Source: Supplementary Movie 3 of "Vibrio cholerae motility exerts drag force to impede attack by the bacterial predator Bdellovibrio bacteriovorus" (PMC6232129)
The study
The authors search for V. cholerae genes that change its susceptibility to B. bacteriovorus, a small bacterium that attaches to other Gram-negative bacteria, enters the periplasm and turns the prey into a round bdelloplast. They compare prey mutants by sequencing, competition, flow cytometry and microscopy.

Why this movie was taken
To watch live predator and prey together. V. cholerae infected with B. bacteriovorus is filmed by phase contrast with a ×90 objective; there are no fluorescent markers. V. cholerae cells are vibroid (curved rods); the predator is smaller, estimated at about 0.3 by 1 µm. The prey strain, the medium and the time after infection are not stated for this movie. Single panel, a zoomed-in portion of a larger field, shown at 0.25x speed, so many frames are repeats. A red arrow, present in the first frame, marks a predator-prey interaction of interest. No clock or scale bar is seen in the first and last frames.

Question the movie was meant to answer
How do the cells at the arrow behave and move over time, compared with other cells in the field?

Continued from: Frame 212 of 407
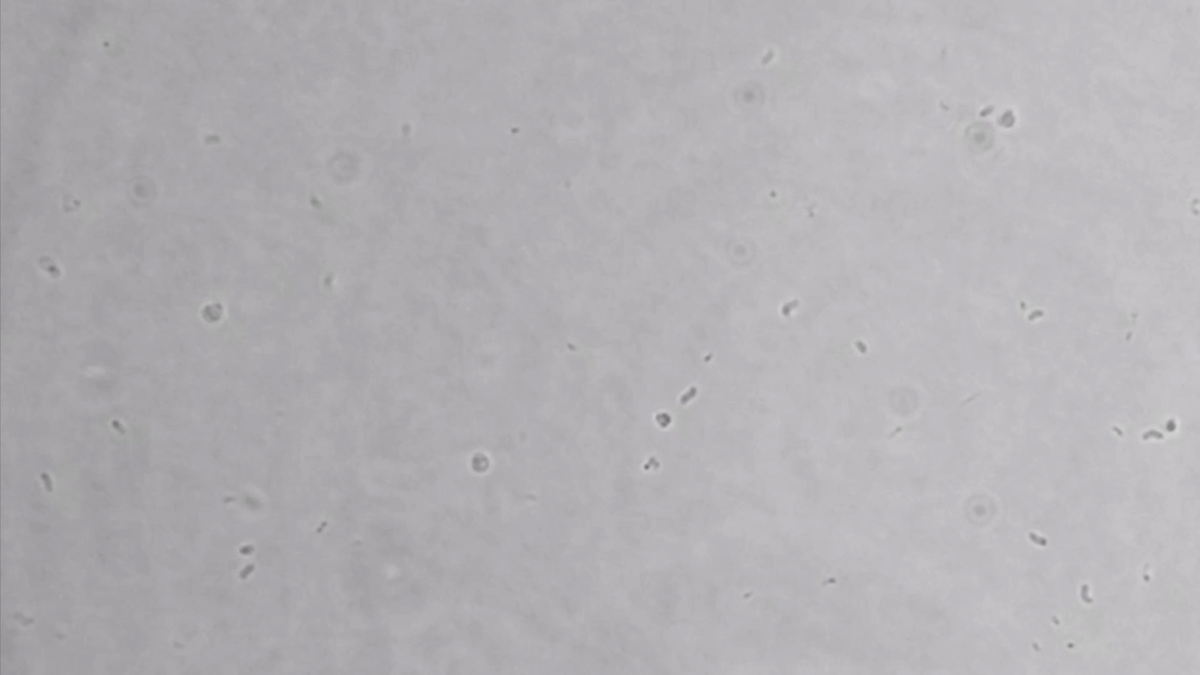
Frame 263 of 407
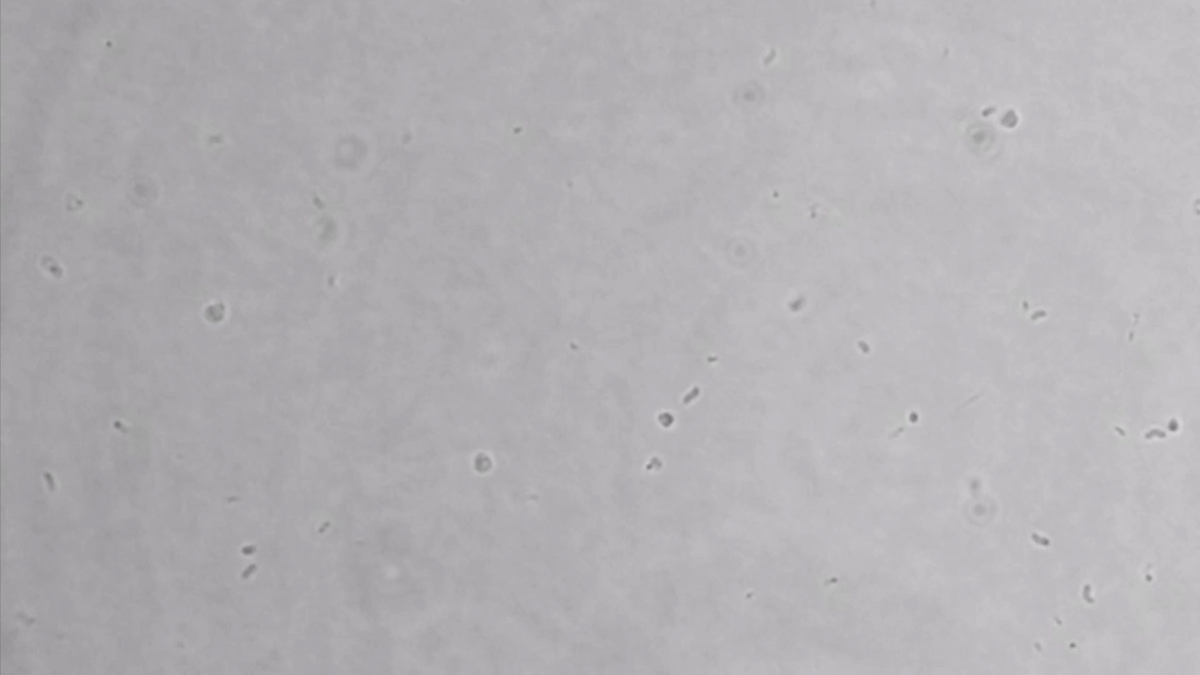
The arrowed cell breaks its steady arc and turns back. It swims about three cell lengths, lingers almost in place for several captured steps, then returns along nearly the same line to close to where it began. Motor reversal explains this better than circling near glass, and *V. cholerae* is known to swim backward by reversing its polar flagellum. The return is slow, about half a cell length per step against more than one earlier, whereas free *V. cholerae* swim forward and backward at nearly the same speed (PMC8478464). Contact with the surface, swimming along the optical axis or an added load could explain both the long pause and the slow return; an attached predator is one possible load but is unresolved. Because swimming resumes, nothing shows lasting paralysis, and the cell has not rounded.

The pale-centred body that barely shifted before proves to be a swimmer: it passes the left-hand probable bdelloplast at another depth without stopping, while another defocused swimmer heads the opposite way and exits. The slow predator-sized speck sharpens into a short, thin rod about half a vibrio long and swims out of the field, alone. Near a faint thin rod, a ring-like defocused body gives way to a compact dark body, probably the same one entering focus; it could be a vibrio end-on, a small bdelloplast or a predator, and no attachment is resolved. Stationary cells keep their shapes.

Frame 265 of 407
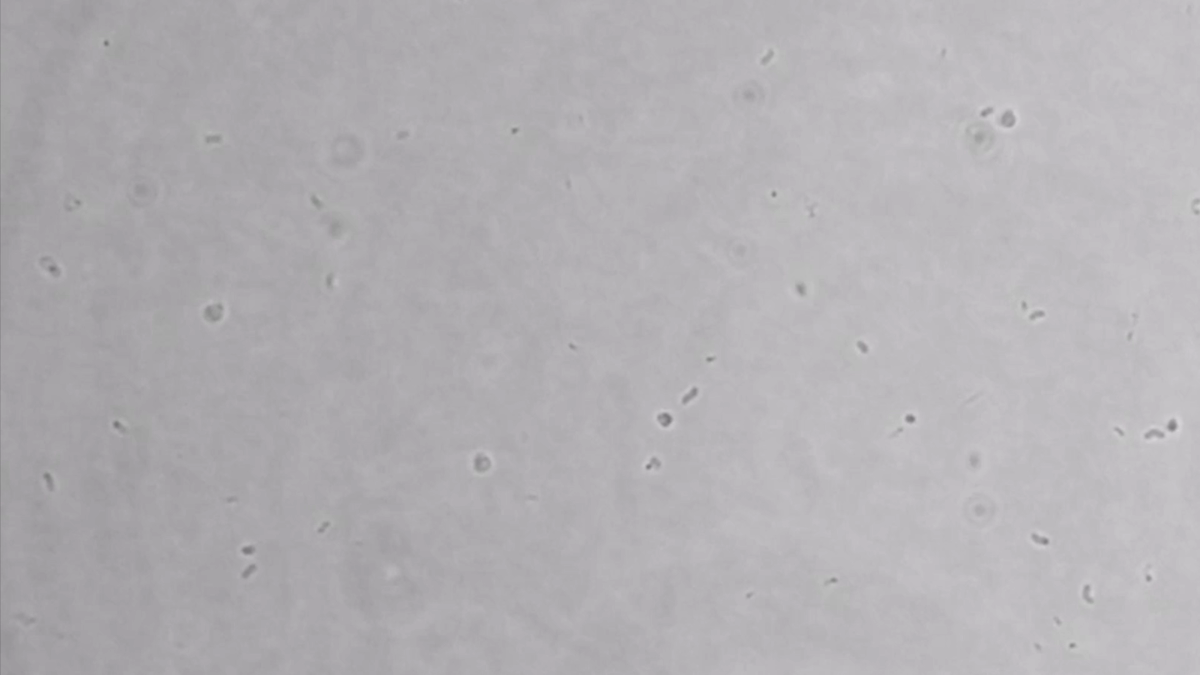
The short bent cell, most likely the arrowed one, is still powered by its flagellum. In effectively one captured step it advances a little under one cell length, while its body swings from an oblique smudge to a compact, nearly perpendicular outline. A curved rod rolling and tilting as it swims would do this. Its motion after the turn-back makes the earlier pause look transient rather than the start of paralysis, though an unseen attached predator is not excluded.

A defocused body that lay against a ring-like, out-of-focus one pulls away by more than a cell length while the ring stays put, so the two were probably passing at different depths, not attached. The defocused swimmer beside the upper-left rod shifts only about half a length, so active cells differ in speed or in how much they move in depth.

The compact dark body and its faint neighbouring rod keep their spacing, sharing only the common drift. A few still rods sharpen with a slight focus change; no entry or rounding is visible.

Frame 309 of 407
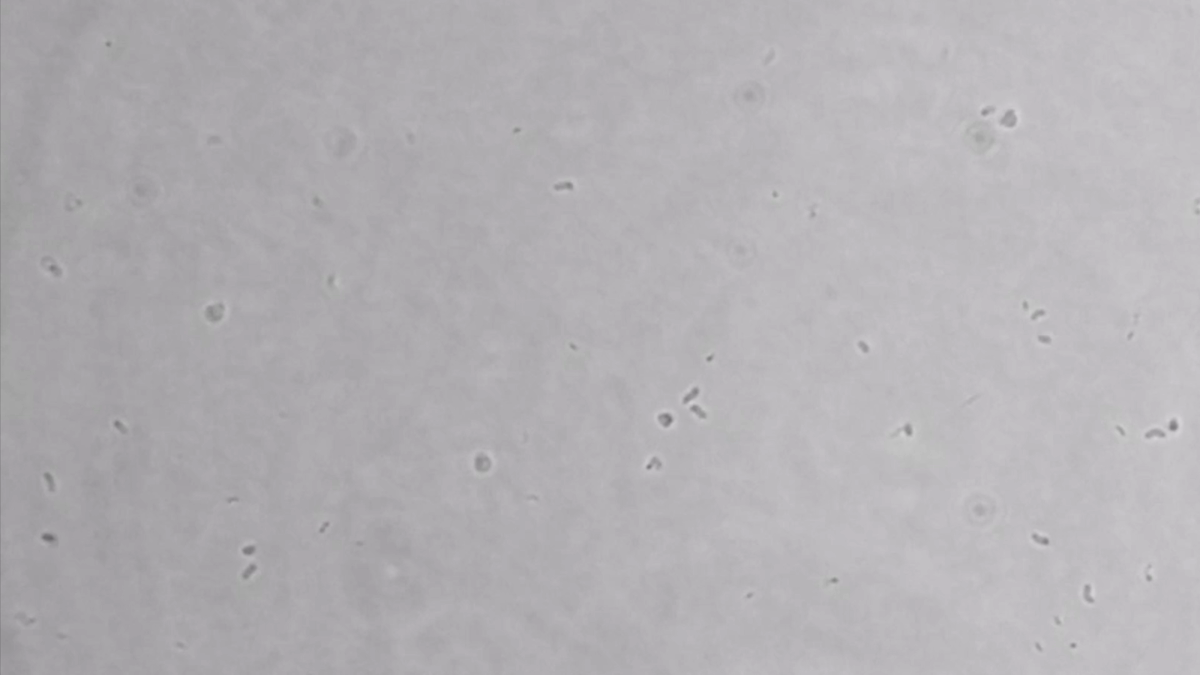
The arrowed cell reverses a second time, which makes motor switching the best reading of its earlier turn-back. After one nearly stationary step it goes back down the line it had just returned along, at first at over a cell length per step, passes the place where it had paused and bends clockwise toward the dark rounded body, about nine lengths in all. *V. cholerae* often makes a turn of about 90 degrees when it resumes forward swimming (PMC8478464); here it simply doubles back. It sharpens into a waisted rod, still compatible with division, a pole-attached predator or a tilted curve, slows on the approach and ends beside the still rod with no attachment shown.

Two other vibrios come into focus, and both also veer clockwise, further support for circling near glass rather than steering by a passenger. The swimmer that left the ring-like body arcs toward a small cluster, and the upper-left swimmer becomes a clear curved rod. Another swimmer enters from below, sharpens and slows to a near stop.

The compact dark body beside the thin, faint rod swings between round and elongated and moves close to that rod's end, so it is probably a short rod often seen end-on, not a bdelloplast. This pivoting could be tethered motor activity, Brownian rocking or a vibrio held by a thin predator; phase contrast cannot tell. The probable bdelloplasts are unchanged.

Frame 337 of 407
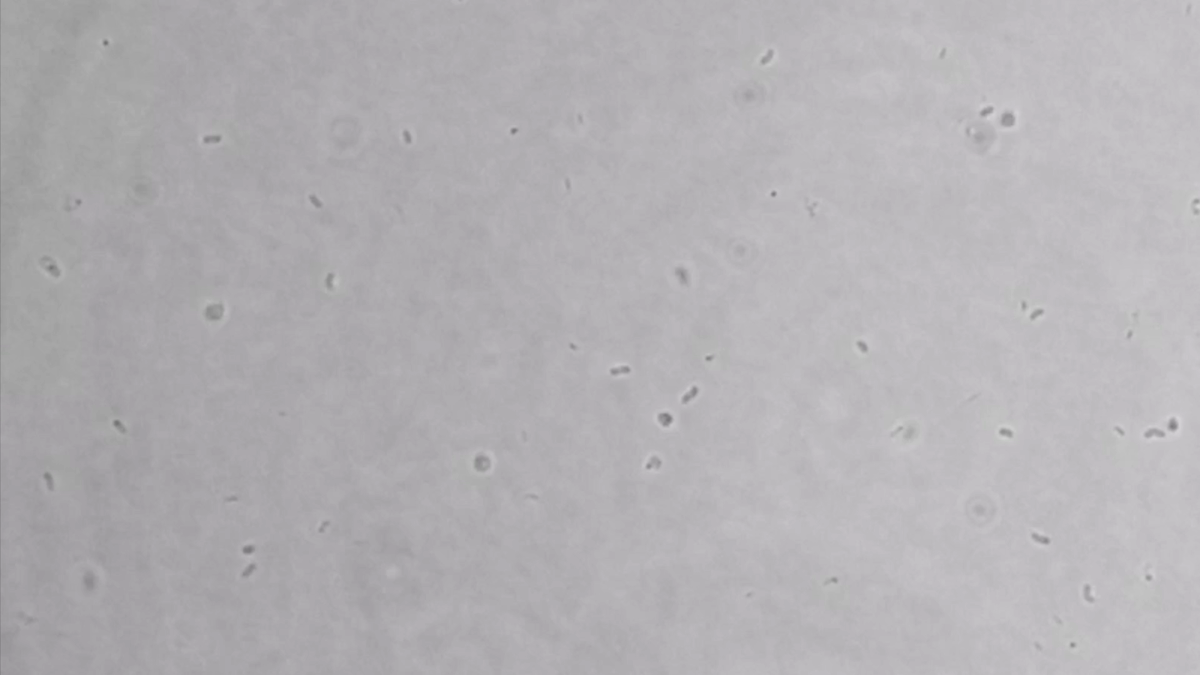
The arrowed cell does not attach to its neighbours. It slips through the space between the dark rounded body and the still rod, lines up end to end with the rod for one captured step so that their outlines touch, then swims on for a total of four to five cell lengths, still veering clockwise. It moves at little more than half its early speed, which close quarters or drag near the surface could explain; nothing follows it out. Its motor works and it has not rounded, but its two-part outline still leaves division or a pole-attached predator open.

Two other vibrios also curve clockwise, over six or seven lengths each; one blurs as it leaves focus. This shared handedness again points to the glass surface. A fourth, near the left edge, hovers almost in place and then backs out along the line it came in on, losing focus. Pausing and reversing are therefore not special to the arrowed cell.

The compact dark body becomes ring-like while its thin neighbour stays sharp. It has therefore shifted in depth, which weakens the idea of a firmly attached pair, though a loose tether remains possible. The probable bdelloplasts are unchanged.

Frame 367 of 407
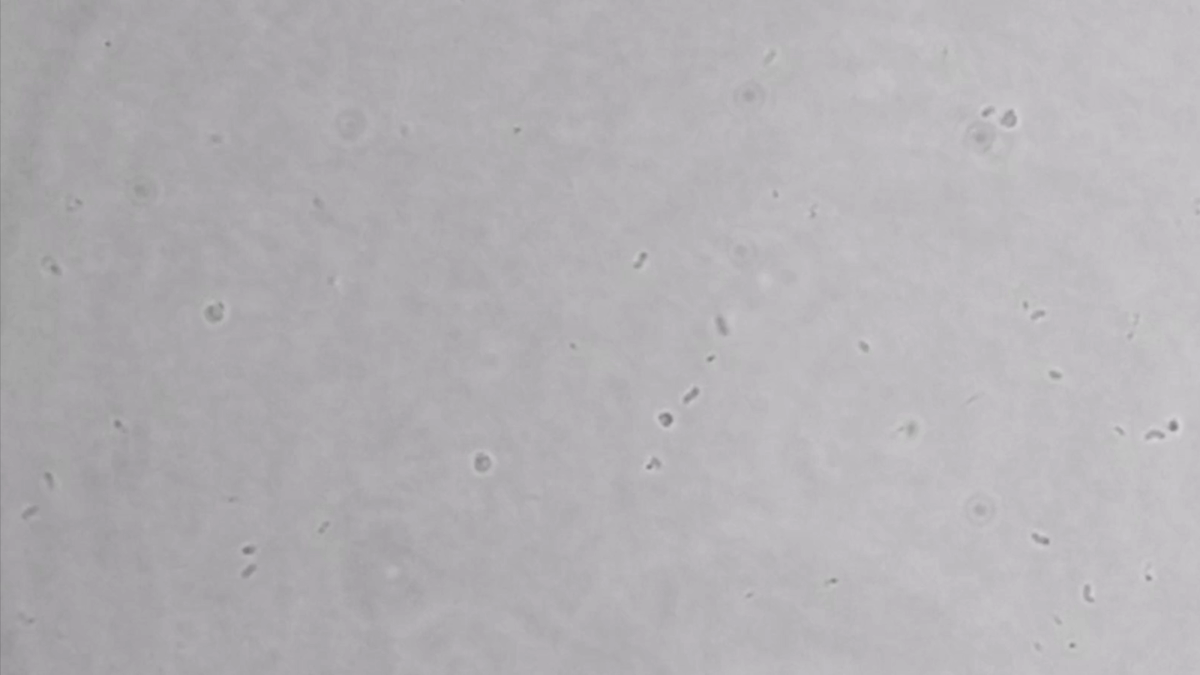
The arrowed cell leaves the dark rounded body and still rod behind under its own flagellar power. It covers about six more cell lengths, turning mostly clockwise, and begins to pick up speed toward the end. It shrinks to a compact outline, then reappears as a waisted, two-lobed rod. Tilting explains the brief compaction, but the recurring waist keeps division or a pole-attached predator possible. If a predator is attached, it has neither stopped the motor nor rounded the prey.

Three other vibrios provide the comparison. One sweeps through a tight clockwise arc. The cell near the left edge reverses once more, going back up the line it had just backed down, then swings clockwise as it sharpens into a rod. A blurred third slows, lingers and slips back slightly, possibly by motor reversal or movement in depth. Pauses and turn-backs are thus common among these vibrios, and none of these cells carries a visible predator.

The compact body beside the thin rod regains a denser outline, so its depth change was reversible and a loose tether remains plausible. Still rods fade and return with focus, which is not lysis; no entry or rounding is visible.

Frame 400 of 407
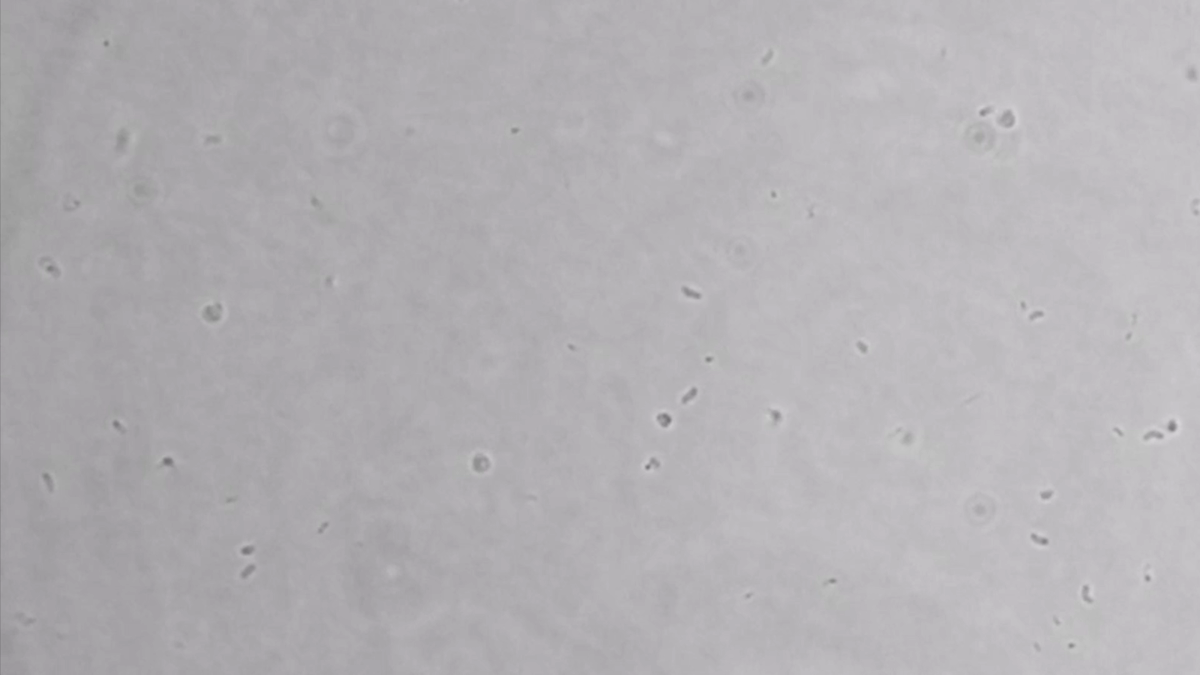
The arrowed cell regains its early speed, about one and a quarter cell lengths per captured step, so its slower passage by the other cells was not the start of paralysis. It bends clockwise toward the slower, blurred vibrio noted earlier; the two briefly lie side by side about a cell length apart and then separate without a stable attachment. The arrowed cell keeps its pace and its smooth arc through the meeting, for roughly eleven lengths in all, and ends hooked and compact. The slower cell backs away slightly, turns and sharpens into a curved rod. A swap of identities would need both cells to change speed abruptly in the same step, so it is unlikely. Both cells are vibrio-sized, so this is not a predator striking prey.

The left swimmer passes a still rod, and the right-hand swimmer sweeps through a tight arc, both again clockwise, as expected near glass. The oval cell with the dark spot and the probable bdelloplasts stay put. Thus no paralysis or rounding of the arrowed cell is seen, though a small attached predator remains unresolved.

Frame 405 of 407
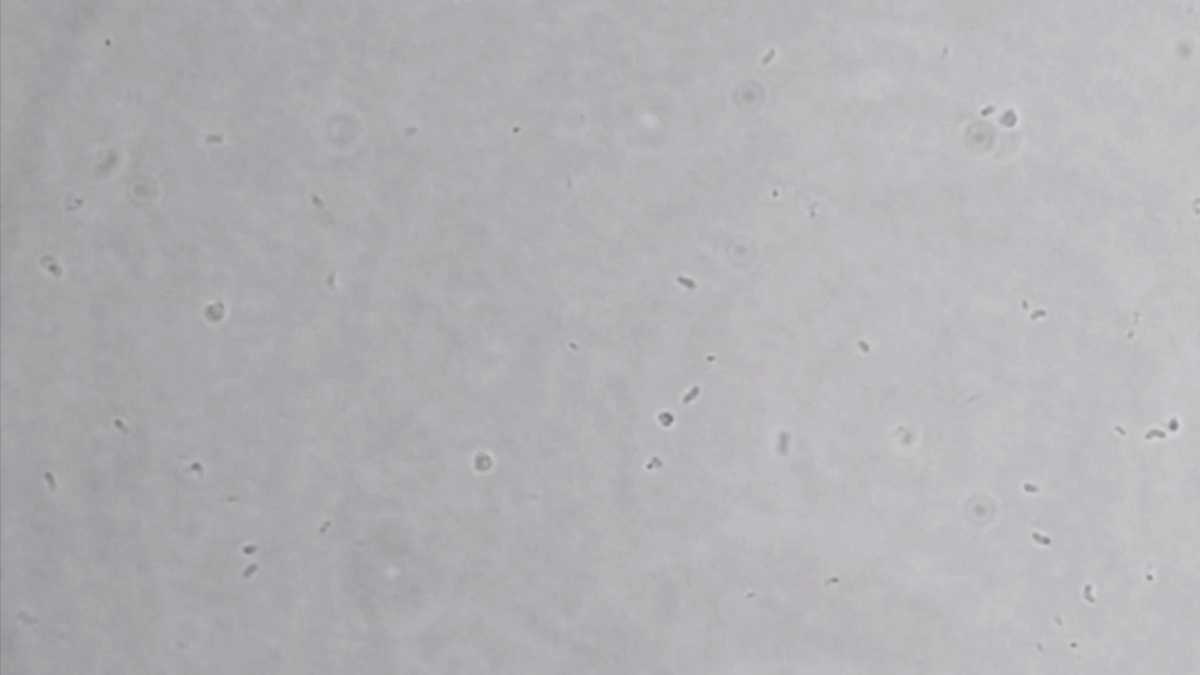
The short bent cell, most likely the arrowed one, is still driven by its flagellum as the movie closes. In what is effectively one captured step, it advances a little over one cell length away from the vibrio it recently passed. It changes from a compact, hooked outline to a longer, blurred rod lying along its path. Rolling and tilting while moving out of focus explains this better than a change in the cell. Its waist is not visible now, but the blur means this cannot rule out division or a small attached predator.

The other vibrio moves only about half a length, so swimming speeds or depth components differ. At least three more swimmers, including the right-hand one, also shift, in different directions, so this is not flow. The oval cell with the dark spot and the probable bdelloplasts share only a slight drift. The arrowed cell thus remains motile and unrounded, with no predator entry seen.

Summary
Motile *V. cholerae* share the liquid with still rods, predator-sized specks and rounded bodies that are probably bdelloplasts. A *V. cholerae* cell swims by rotating one polar flagellum. In other work, *B. bacteriovorus* attaches, enters the periplasm, and prey motility is lost as the cell rounds.

The arrowed cell can be followed from capture to capture through the whole clip. Out of focus in frame 1, it lapped a clockwise loop about six cell lengths across nearly one and a half times (frames 1–95), then opened into a wider clockwise arc. It slowed sharply beside a small branched cluster (184–196), paused and backed up at about half speed (216–265), then reversed again and swam on (265–281). It slipped between a dark rounded body and a still rod (309–325) at little more than half its early speed, regained full speed by 367–373, passed another vibrio near 380 and was still moving at 405. A predator-sized speck swam slowly anticlockwise past a rod and rounded body (63–208) and left the field by 263 without attaching. Most rods and the rounded bodies stayed put. No entry, rounding or lysis was seen. The clip holds about 100 distinct captures and gives no capture rate, so frame numbers are the only reliable times.

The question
Partly answered. The cell at the arrow swims throughout, mostly curving clockwise, and changes outline as it rolls and tilts, with one marked slowing and two reversals. It is among the fastest swimmers in the field and contrasts with the stationary rods and rounded bodies. Its behaviours are not distinctive: other vibrios here also veer clockwise, pause and reverse (63–95, 309–367), and uninfected vibrios in the paper's comparison movie also loop clockwise and slow briefly. If a predator is attached, it has not immobilised the prey. Phase contrast never separates predator from prey on this cell, so the movie cannot confirm the interaction.

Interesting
First, most curving vibrios turn clockwise. This probably reflects hydrodynamic steering near glass rather than a passenger; I am fairly confident, because uninfected cells do it too and three-dimensional tracking found right-handed curvature of forward runs along the chamber floor (PMC8478464). Filming the infected mixture well away from any surface would test it.

Second, the arrowed cell repeatedly looks waisted or two-lobed (frames 120–208, 309, 367), and its backward run is unusually slow. It could be dividing, seen at a tilt, or carrying a predator at one pole as an extra load. Short uninfected vibrios also look two-lobed at moments, which favours tilt. If a predator is there, prey can swim for a while after attachment. My confidence in any one reading is low; a fluorescent predator and a prey membrane or periplasmic marker, filmed until rounding, would decide.

Third, the slow speck, about half a vibrio long, is the best candidate for a free predator, and it passes possible prey without stopping. Its slowness compared with published *Bdellovibrio* speeds (up to 160 µm/s, PMC10225642) leaves its identity open; a labelled predator would settle it.

Fourth, a compact body beside a thin rod pivots and changes depth reversibly while staying nearby (frames 263–367, with an out-of-focus body still there at 405). It may be loosely tethered, perhaps by a predator or a surface-bound flagellum, or merely a neighbour. Confidence is low; labelled predators, flagellar stain and motor-dead prey would separate these.

